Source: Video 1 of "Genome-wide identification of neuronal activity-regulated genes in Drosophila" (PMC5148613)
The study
The authors stimulate fly neurons in several ways (light-gated channel, heat-gated channel, high KCl) and use sequencing to look for genes whose expression responds to neuronal activity.

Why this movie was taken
It is a check on the KCl stimulation, done on dissected adult brains. The voltage sensor ArcLight is expressed in PDF+ (circadian) neurons (Pdf-GAL4;UAS-ArcLight); by its known design, its fluorescence falls when the membrane depolarises. The brain is pinned in a chamber in hemolymph-like saline (5 mM KCl), and high-KCl buffer (85 mM in Methods, 90 mM in the main text) is perfused in. Single greyscale panel, widefield fluorescence, 60x water-immersion objective. Methods give 2 Hz recording, 500 ms exposure, 50 ms intervals; 300 frames. In the accompanying plot KCl enters at about 60 s and is washed out from about 110 s; that this file follows exactly that timing is not stated. No clock, labels or scale bar in the frames shown.

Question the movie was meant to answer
Does ArcLight fluorescence in PDF+ neurons change when KCl is perfused, and if so how and when?

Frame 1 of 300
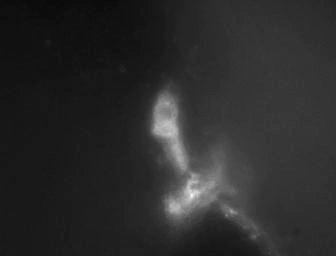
The cells here are PDF neurons, clock neurons of the adult fly brain that normally fire spontaneously and release the neuropeptide PDF to help set daily activity rhythms. In other work, their firing rate and resting potential vary with time of day. Each sends a neurite from its cell body into arbors and longer projections. Here at least one soma is well resolved, with a dimmer interior that is probably the nucleus, from which the membrane-targeted ArcLight is excluded. A thick neurite, or several bundled together, runs from it to a bright, blurred region that probably combines arbor and out-of-focus somata, and a thinner process with bright spots leaves that region. Whether these are large or small LNvs cannot be settled from this view.

At 5 mM external potassium, the steep K+ gradient holds the membrane negative. Raising potassium to 85–90 mM should shift the K+ equilibrium potential by roughly 70 mV, depolarising the neurons directly without needing synaptic input. ArcLight's voltage-sensing domain should then move and dim its attached fluorescent protein.

The neurons are presumably still in low-potassium saline, and ArcLight is clearly visible in soma and processes. One frame gives no absolute voltage, so this brightness serves as the baseline for later comparison.

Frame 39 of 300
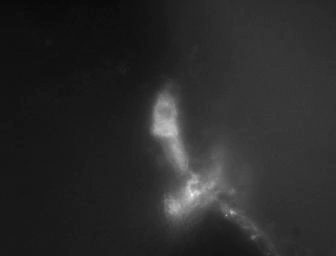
The PDF neurons appear to be holding a steady average membrane voltage, as expected if they are still in 5 mM potassium. ArcLight shows no abrupt drop: it slips by only about 1% in the soma, 3% in the arbor and 5% in the thick neurite, smoothly over the whole interval. At the nominal 2 Hz, this covers about 20 s, well before the 60 s KCl entry in the accompanying plot, if this file follows that timing.

A steady signal does not mean the neurons are silent. Each 500 ms exposure averages over any spikes, and in many fly neurons spikes are small by the time they reach the soma, so ongoing firing could leave little trace here.

The spots on the thin process look crisper and the surrounding haze a little weaker, while the nucleus-like interior of the soma changes its outline. This fits a small focal shift of the tissue with slow bleaching better than depolarisation, which should dim the soma membrane as much as the neurite and would not sharpen anything.

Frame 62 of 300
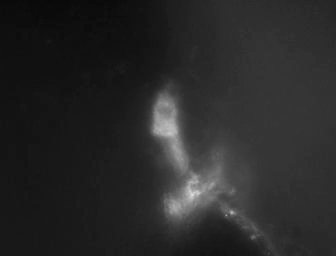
The PDF neurons still appear to be holding their average membrane voltage, with no sign that high potassium has reached them through most of this interval. ArcLight goes on slipping slowly, by roughly 3% in the soma and 4% in the arbor and thick neurite, and the glow of the surrounding brain slips by a similar amount. At the nominal 2 Hz the interval ends at about 31–34 s, still ahead of the plotted KCl entry if the timing matches.

Slow bleaching or focal drift probably explains this shared, gradual fade. Raised potassium should depolarise the labelled neurons' membranes, perhaps with short delays as it diffuses into the tissue, and need not dim the tissue around them equally. This drift, about 1% every ten seconds, is the baseline that any KCl-evoked fall must clearly exceed.

Only in the very last frame does the fade quicken, with nearly 1% lost at once from soma, neurite, arbor and background together. One frame is too little to say whether this will last.

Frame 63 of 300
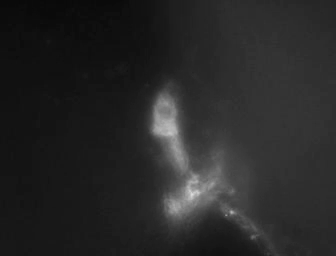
The preparation dims abruptly in this single frame step, about half a second, but probably not because the PDF neurons have depolarised. ArcLight loses about 1.5% in the soma and about 2% in the thick neurite and arbor, around ten times the usual change between frames, and this continues the drop that began one frame earlier. The glow of the surrounding brain falls by nearly 3%, and so does the faint light over the cell-free bath beside the brain, proportionally even more.

Dimming shared at the same instant by neurons, unlabelled tissue and bath is more easily explained by a change in the light reaching the camera than by membrane voltage. The solution being switched, with a small change in bath level, could do this, but that is a guess and no marker shows it.

ArcLight itself responds in tens of milliseconds (PMC3842285), so a fast depolarisation would also fit in one frame. It should, however, have been strongest in the labelled membranes, and potassium would need to replace the bath saline and diffuse into the brain, probably over seconds.

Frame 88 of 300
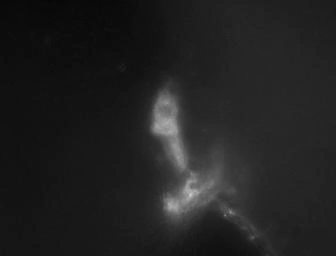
The PDF neurons may be starting to depolarise in the second half of this interval. The abrupt field-wide drop ends within three or four frames, and ArcLight then holds nearly steady for about five seconds, so that drop was brief rather than the start of a continuous decline. From about frame 80 (40–44 s nominal) a second, accelerating fall begins. By the end the soma has lost about 9%, the arbor 12% and the spotted process 18% since the last note, several times faster than the earlier drift. Constant-light bleaching should not speed up like this.

Potassium now reaching the tissue would fit, although this is well before the plotted 60 s. The thick neurite changes late and least, perhaps because part of it comes into better focus.

The glow of the brain beside the neurons falls slightly earlier and further, by about a quarter, which autofluorescence should not do in response to PDF-neuron voltage. Some of it may be blurred ArcLight: large LNvs are known to arborise widely in the medulla of the optic lobe (PMC8502870), and superficial branches could meet potassium first. A change in illumination or optics is the rival explanation. After allowing for this local glow, soma and arbor still lose several percent.

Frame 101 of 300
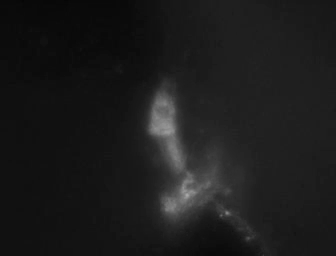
The PDF neurons are probably depolarising, and ArcLight is falling at its fastest so far. In only 13 frames the soma loses about 10%, the thick neurite 15% and the arbor nearly 19%, with the steepest loss around frames 90–94. That would fit potassium replacing the bath saline and diffusing into the tissue, collapsing the K+ gradient across all the neurons' membranes. The arbor falls ahead of the soma, as it might if potassium reached the arbor first, though a focal change could give the same order.

The evidence is not yet decisive. The glow of the surrounding brain fades by 13–18% too, almost as if everything were being scaled down together, so weaker illumination or a changed light path could account for much of the dimming. Bleaching is a poor explanation for such a sudden acceleration. The brain also shifts sideways in this interval, by roughly a tenth of a soma width at the soma and more at the arbor, while the spots on the thin process sharpen; a change in perfusion flow could be moving it, but this is a guess.

At roughly 50–55 s nominal this is still somewhat before the plotted 60 s. A reversal after washout would favour a reversible cause over bleaching.

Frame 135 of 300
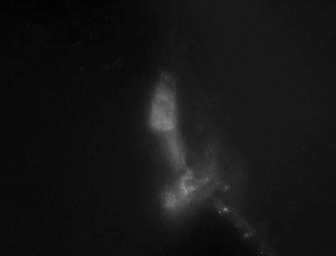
The PDF neurons are probably still depolarising, but the fall is slowing. ArcLight loses a further 15% in the soma, 17% in the arbor and 23% in the thick neurite, each frame taking less than the one before, as expected if potassium around the cells is approaching its new level. At roughly 67–74 s nominal this now overlaps the plotted KCl entry, though the main dimming began near 40 s.

ArcLight now stands about a third below its first level in the soma and about 45% below in arbor and neurite. In cultured cells the sensor loses 30–40% for a 100 mV depolarisation (PMC4242678), so the roughly 70 mV available here should give at most about 20–30%. If the displayed brightness is proportional to fluorescence, something adds to voltage. The brain glow falls by a fifth to a third in the same interval, which points to a shared optical change; some bleaching and focus change are also likely. Intracellular acidification could contribute, since ArcLight's fluorescent protein is pH-sensitive, but this is a guess.

The brain keeps shifting and the spots on the thin process and the looped strands of the arbor grow sharper, while the soma's nucleus-like interior loses contrast. The spots stand out because they come into focus, so their brightness says little about voltage.

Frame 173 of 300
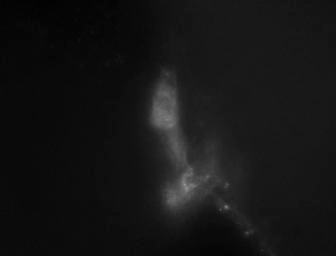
The PDF neurons probably reach their most depolarised state here, and the arbor stops dimming. ArcLight in arbor and spotted process bottoms out around frame 155 (about 77–85 s nominal) and then rises by 1–3%, while the soma and thick neurite lose another 5–6%, most of it early in the interval. At roughly 86–95 s nominal the interval ends inside the plotted KCl period, when high external potassium should hold the membrane near a less negative K+ equilibrium potential. In other neurons, such a sustained depolarisation inactivates sodium channels, so an initial burst of firing can give way to silence while calcium entry continues; this average signal can show neither.

The glow of the brain beside the neurons turns up first, from about frame 145, by a few percent. Neurons and glow therefore part company for the first time: the soma still fades while its surroundings brighten. That favours something happening in the labelled cells, whether voltage, acidification or residual bleaching, over a simple change of illumination.

If the fast fall near 40 s marks potassium's arrival, the plotted 50 s exposure would end around 90 s in this file rather than 110 s. The two clocks may simply differ, but this is a guess.

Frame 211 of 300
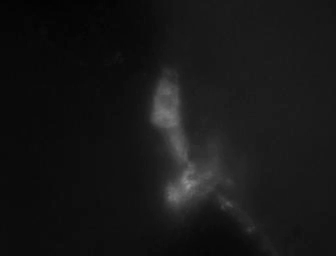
The PDF neurons probably begin to repolarise late in this interval, because ArcLight turns upward in soma, neurite and arbor together. First comes a brief interruption: over about frames 182–189 (91–104 s nominal) ArcLight drops by about 2–4%, and the light over the cell-free bath drops with it, proportionally much more. This resembles the abrupt field-wide step near 32 s, so a solution switch or change in bath level is a plausible but unproven cause for both.

From about frame 190 the signal then climbs steadily. By the end the soma is about 4% above its minimum, and the arbor and thick neurite about 7% above theirs. Falling potassium should do exactly this, as the K+ gradient is restored and ArcLight brightens. The climb begins at 95–105 s nominal, slightly before the plotted 110 s washout. Bleaching can only dim, so it cannot produce this rise, but the brain glow brightens too and an optical change remains possible.

Depth changes as well. The spots on the thin process blur strongly around the same time and the nucleus-like interior of the soma becomes clearer. Such opposite changes in focus point to tissue movement, perhaps driven by perfusion flow, and may add to local brightness changes.

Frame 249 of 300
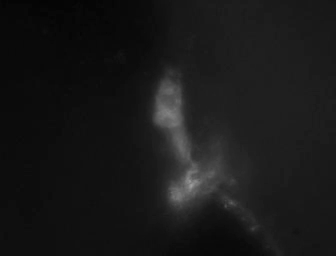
The PDF neurons are probably repolarising slowly. ArcLight rises steadily through the whole interval, by about 5% in the soma and 6% in the thick neurite and arbor, without a step or a reversal. At roughly 125–137 s nominal this lies after the plotted start of washout, when falling potassium should restore the K+ gradient and let ArcLight brighten again. It weakens bleaching as the explanation for the earlier fall, since bleached fluorophore does not recover on this pattern.

The slow pace is far below the sensor's own speed, so it would have to reflect how fast potassium leaves. In flies, a glial blood-brain barrier prevents uncontrolled entry of ions into the nervous system (PMC4231875), so the fluid around the neurons could lag behind the bath in both directions.

The surrounding brain glow brightens by a similar or larger proportion. After allowing for it, soma and arbor still gain, but a change that scales all the light, such as illumination recovering, would look much the same. The spots on the thin process regain a little definition as the tissue drifts sideways, so focus contributes locally.

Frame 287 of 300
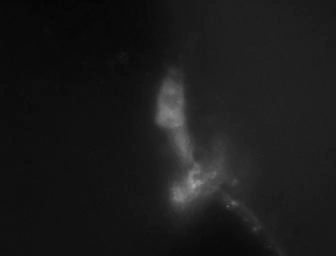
The PDF neurons appear to go on repolarising at an unchanged, slow pace. ArcLight gains about another 5% in the soma and 6% in the thick neurite and arbor, rising together as falling potassium should make them. At roughly 143–158 s nominal they would be 30–50 s past the plotted start of washout.

The signal is still well below its first level, at a little over two thirds in the soma. Part of the gap is probably bleaching: the slow drift before the fall, if continued, would have removed several percent by now. The rest may be depolarisation that has not yet reversed, because potassium clears slowly past the glial barrier, or acidification of the cytoplasm, which would dim ArcLight's pH-sensitive fluorescent protein and could recover slowly. By eye these cannot be separated.

The brain glow brightens in step, again by about 5% beside the neurons. That parallel is the main reason to hold back from reading the rise as voltage alone: blurred ArcLight light within the glow would explain it, but so would a returning light level. The brain shifts a little further, without enough change in focus to explain a rise seen in soma, neurite and arbor alike.

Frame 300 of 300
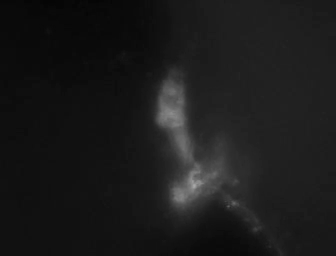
The PDF neurons reach the end of the recording partly recovered and still brightening. ArcLight gains a further 2% in soma, neurite and arbor over these 13 frames, the same slow climb as before, so repolarisation was probably under way but unfinished. At roughly 150–165 s nominal, potassium should have been leaving the bath for 40–55 s if the plotted timing applies.

Over the whole movie, ArcLight drifts down slowly, drops slightly and abruptly near 32 s, falls fast from about 40 s, reaches its lowest level at about 77–105 s depending on the part of the cell, and then climbs to the end. The soma, neurite and arbor each finish about a third below their first level, having regained about a quarter of what they lost. A reversible fall in this order is what KCl and washout should produce, and bleaching alone cannot give it.

The surrounding brain glow follows much the same course, so voltage cannot be separated from a reversible change in light or optics here. Another possible contributor is acidity: ArcLight's fluorescent protein is pH-sensitive, and in other neurons sustained depolarisation acidifies the cytoplasm. A normal-saline perfusion and a labelled brain with a voltage-insensitive marker would help separate these.

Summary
PDF clock neurons hold a negative membrane voltage through their steep K+ gradient. Raising external potassium should collapse it and depolarise soma, neurite and arbor directly, dimming ArcLight; washout should reverse this. For the first 60 frames (30–33 s nominal) ArcLight drifts down by only about 2–7%, as expected for a stable average voltage with some bleaching and drift. A small abrupt dimming at frames 61–66 affects neurons, brain glow and cell-free bath alike, so it is probably optical, perhaps a solution switch. The main fall starts near frame 80 (40–44 s), is steepest at frames 90–94 and slows after frame 135.

The arbor reaches its minimum near frame 155 (77–85 s) and the soma near frame 190 (95–105 s), after a second brief field-wide dip. ArcLight has then lost about 40–50%. From frame 190 soma, neurite and arbor all brighten steadily to the end, regaining about a quarter of the loss. Bleaching cannot explain that rise. The surrounding glow falls and recovers in a similar way, so a reversible depolarisation is likely but an optical contribution is not excluded.

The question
Yes for the fluorescence change, partly for its cause. ArcLight falls in the PDF neurons and partly recovers, in the order expected for KCl followed by washout. The fast fall begins about 15–20 s before the plotted 60 s KCl entry, and recovery begins by about 95–105 s, slightly before the plotted 110 s washout. This file may therefore run ahead of the plot, but no marker shows when KCl arrives. In cultured cells ArcLight loses 30–40% per 100 mV (PMC4242678), so a fall of 40–50% is more than a shift of about 70 mV should give, if displayed brightness is proportional to fluorescence. Because the glow shares the change, voltage probably accounts for only part of it. A normal-saline perfusion control and a voltage-insensitive membrane marker are needed.

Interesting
1. The soma does not measurably swell in high potassium: once its movement is followed, its outline keeps nearly the same length and width, within about 5%. A faint labelled cap beyond the soma, on the side away from the neurite, is present from the start and becomes more distinct from about frame 115, probably as it comes into focus; it may be a neighbouring soma or process. Confidence is moderate. Volume imaging would test it.

2. The brain glow falls by about half, starting around the same time as the neurons or slightly earlier, and regains about a quarter to a third. It may be blurred ArcLight from widespread PDF arbors, a change in illumination or bath optics, or flavin autofluorescence responding to potassium. The change is clear, its cause very uncertain. Brains without ArcLight, perfused with and without KCl, would separate these.

3. The arbor dims and turns around earlier than the soma: half of its fall is over by about frame 95, against about frame 104 in the soma, and its minimum comes well before the soma's. Earlier access of potassium to the arbor, slower acidification in the soma, or different focus could cause this. Confidence in the order is moderate, in each cause low. Potassium and pH sensors with patch recording would help.

